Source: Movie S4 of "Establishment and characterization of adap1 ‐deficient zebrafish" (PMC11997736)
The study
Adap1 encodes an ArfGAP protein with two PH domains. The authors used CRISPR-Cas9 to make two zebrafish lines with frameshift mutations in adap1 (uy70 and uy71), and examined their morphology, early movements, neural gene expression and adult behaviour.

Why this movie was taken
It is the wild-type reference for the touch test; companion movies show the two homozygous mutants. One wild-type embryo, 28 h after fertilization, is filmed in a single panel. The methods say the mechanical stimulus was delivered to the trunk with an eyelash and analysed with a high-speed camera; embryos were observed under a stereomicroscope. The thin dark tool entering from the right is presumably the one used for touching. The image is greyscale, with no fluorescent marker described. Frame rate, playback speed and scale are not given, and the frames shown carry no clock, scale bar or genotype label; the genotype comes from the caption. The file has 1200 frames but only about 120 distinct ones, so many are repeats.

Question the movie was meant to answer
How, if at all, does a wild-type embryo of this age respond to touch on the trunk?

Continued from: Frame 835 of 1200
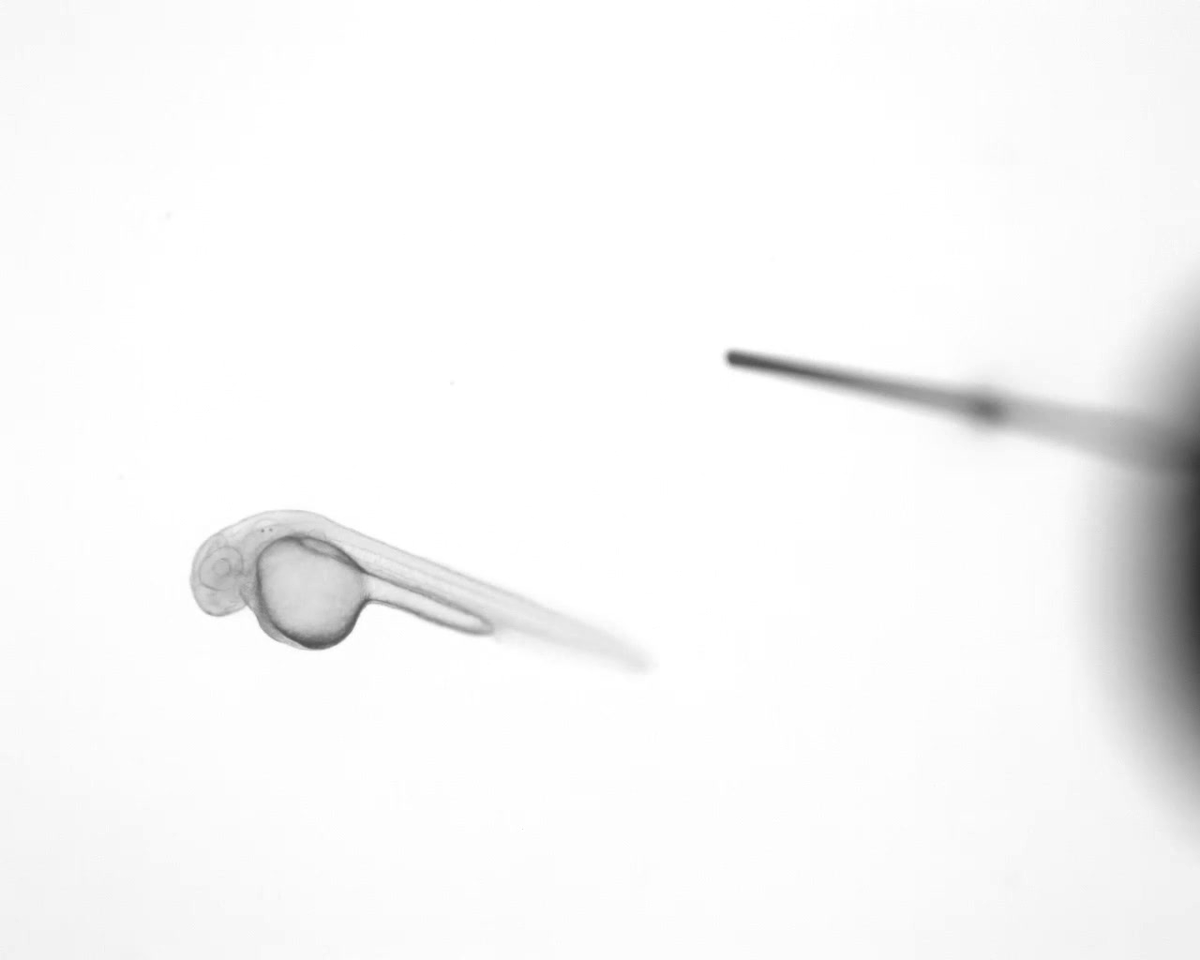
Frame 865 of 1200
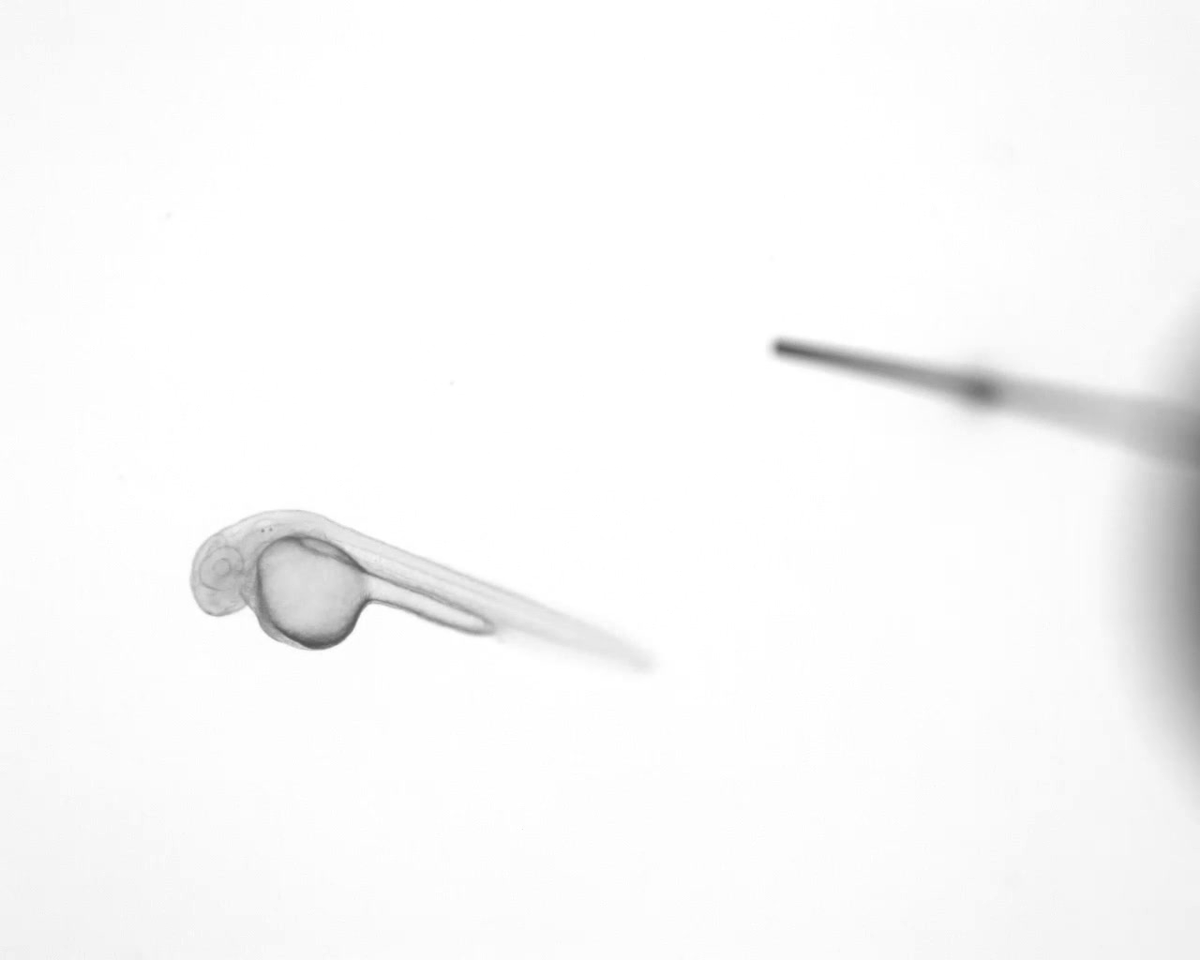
The embryo stays at rest, with no sign that its motor circuit is driving either flank, but its tail has not finished straightening. Head, eye, otoliths, yolk and yolk extension all hold their places, while the tail tip keeps creeping tailward, by a little over half a percent of body length. A smooth, one-way change this slow fits notochord and relaxed muscle springing back better than a stroke.

The tail tip is still blurred and the body still looks about 6% shorter than before the touch, so the tail is probably still slightly bent or tilted out of the focal plane. A weak contraction that is slowly letting go is less likely, but cannot be excluded.

The tool withdraws further from the skin and draws no reaction, leaving the embryo without any evident touch input. Its quiet fits a burst that ended by itself, but this interval adds only two or three distinct frames, too few to tell whether spontaneous coiling will resume.

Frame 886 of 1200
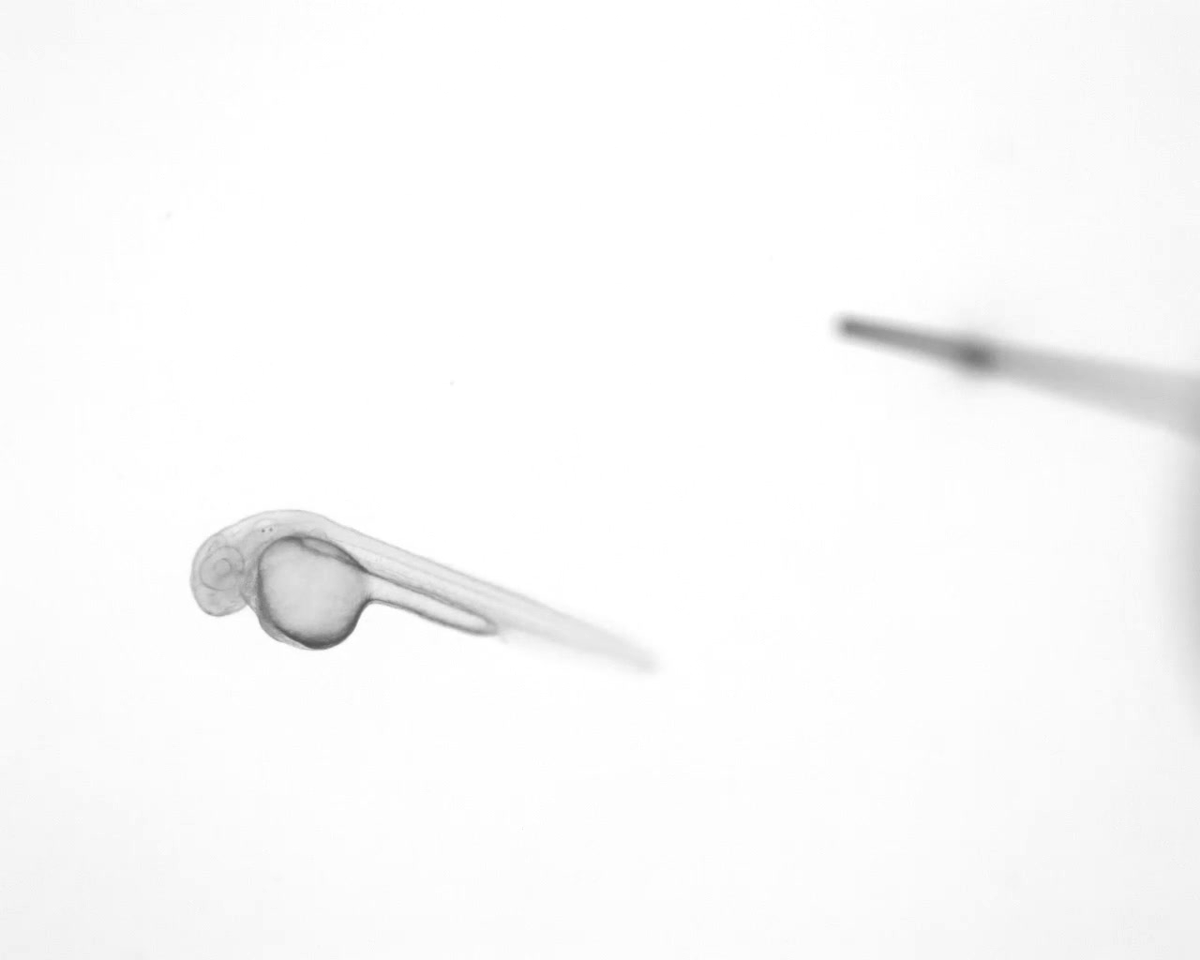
The embryo stays at rest, and its trunk muscle shows neither a twitch nor a coil. Head, otoliths, yolk and yolk extension keep their places. The tail tip again creeps tailward by a little over half a percent of body length, at about the same slow rate as before. The axis is therefore still opening and remains about 5% shorter in view than before the touch.

The tool withdraws further in a couple of steps. The embryo's lack of reaction again fits a circuit driven by contact with the skin rather than by movement nearby, although the tool is now so far away that this is a weak test.

Lying on its side is probably a passive posture that needs no muscle drive: from other work, embryos this young have no inflated swim bladder and cannot yet hold themselves upright. The pose therefore fits a silent motor circuit, but two or three more distinct frames do not show how long that silence lasts.

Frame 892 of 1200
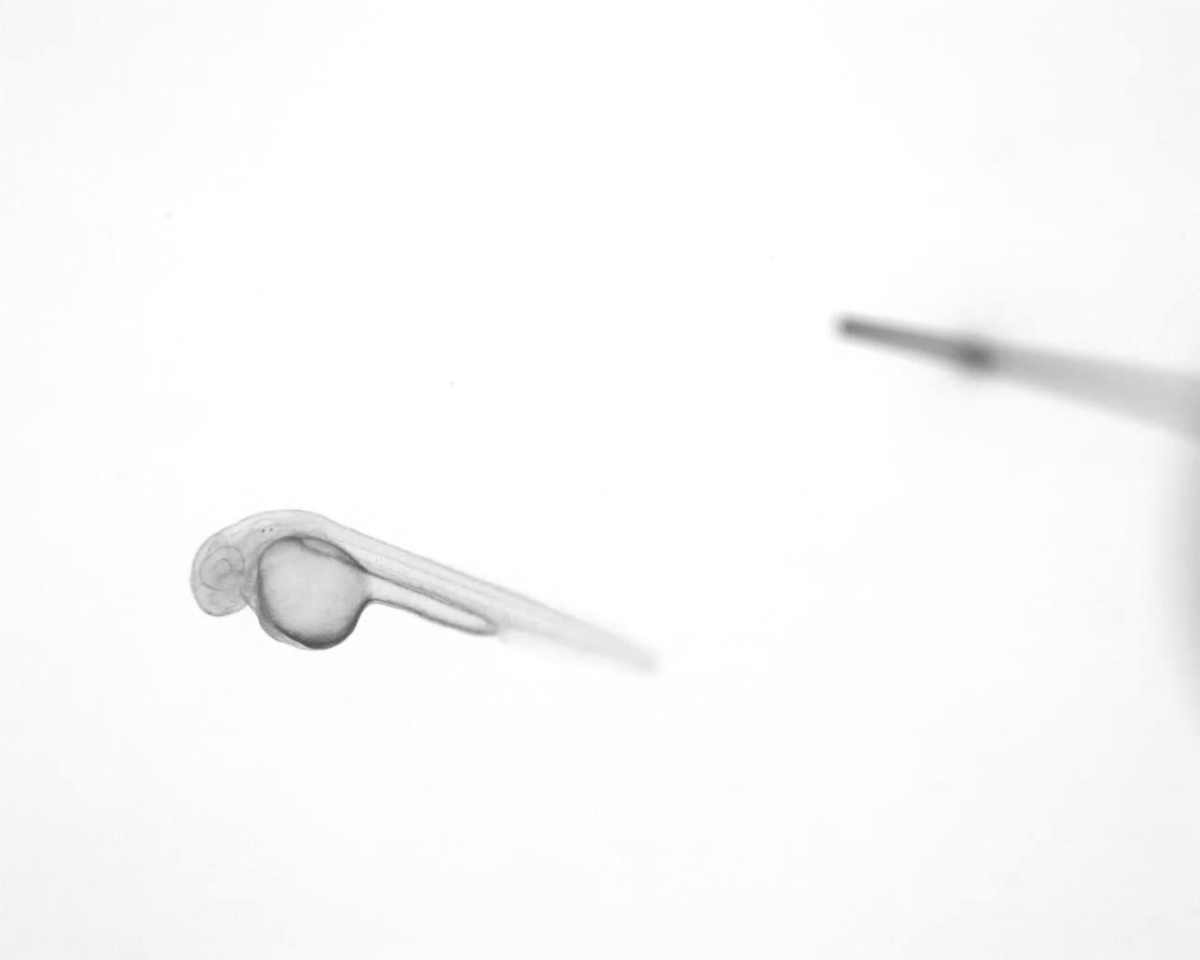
The embryo does not visibly change: head, eye, otoliths, yolk and tail tip all hold their places, and its trunk muscle shows no twitch or coil. The tool, which had been withdrawing, holds still as well, so these frames are probably repeats of one image. They therefore add almost no real time in which the motor circuit could have shown activity.

The reading stays as it was: touch on the trunk was followed by a brief burst of bending and a glide, after which the embryo came to rest without further contact. Whether the circuit is simply silent or would soon coil spontaneously cannot be judged from this interval.

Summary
The wild-type embryo turns a touch on the trunk into a brief escape. In other work, Rohon-Beard neurons in the skin excite spinal interneurons, and motor neurons then contract one flank while crossed inhibition silences the other.

The embryo stayed still as the tool approached and its tip crossed the outline of the back (385–447). By 465 the head and yolk had been pushed about 2–3% of a yolk diameter away from the tool. By frame 475 the trunk had begun to bend; by 484 it had formed a C-coil, which then tightened further. By 526 an opposite bend had started behind the yolk, and by 565 it had passed into the tail, suggesting alternating, head-to-tail muscle activity. A third, shallower curve followed. The body looked about a fifth shorter than at rest at 604, so further bending may have been hidden in depth, though recoil and tilt could contribute. From about 604 to 814 the embryo glided while its axis straightened, and by 835 it had stopped. It showed no further coil through to the end of the file (frame 1200), while the tail slowly went on straightening. Its yolk ended roughly three yolk diameters from where it began, with the head turned away from the tool. Real durations are unknown.

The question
This wild-type embryo responds with a strong coil, an opposite bend and a short glide that carries it away from the tool, then comes to rest without further contact. The movie answers clearly what this embryo did: compare frame 385 (still) with 475–565 (bending), 604–814 (gliding) and 892 (at rest). It also makes touch the likely cause: the push on the body comes just before the first bend, after a long quiet approach. In the companion movies, one uy70 and one uy71 mutant also begin a C-coil as the tool reaches the back, which makes three coincidental spontaneous coils unlikely, although each is a single trial. Sustained swimming was not shown, and latency and speed cannot be measured. The uy71 embryo unfolds into an opposite bend as this one does. The uy70 embryo coils once, straightens slowly and travels little. One embryo per genotype cannot show whether adap1 matters.

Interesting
1. The tool tip overlapped the body outline for some time without effect, and the embryo then responded almost maximally once its body was displaced. The circuit may have a sharp threshold for skin deformation or for the number of sensory neurons recruited; in 30–34 h embryos, several Rohon-Beard neurons must fire together to evoke the turn away from touch (PMC4904276). Confidence is low, since the depth of the tip during the overlap is unknown. Graded pushes with a force probe, combined with calcium imaging of Rohon-Beard neurons, would test this.

2. The embryo rolled during the burst, yet settled with the same flank toward the camera and its head turned by about 80 degrees. The repeated side may be chance, passive mechanics of the heavy yolk, or early balance control. The outcome is clear but its cause is not. Repeated trials from either side, with two-view filming and otolith-deficient embryos, would separate these.

3. The tail kept straightening long after the glide stopped: the body looked about 5% shorter than at the start at frame 892 but only about 1% shorter at the end of the file, as the tail came back toward focus. Slow passive recoil by notochord and muscle, or a tilted tail settling, is probable; weak contraction that fades slowly remains possible. Motor nerve recordings alongside filming from two angles would tell.

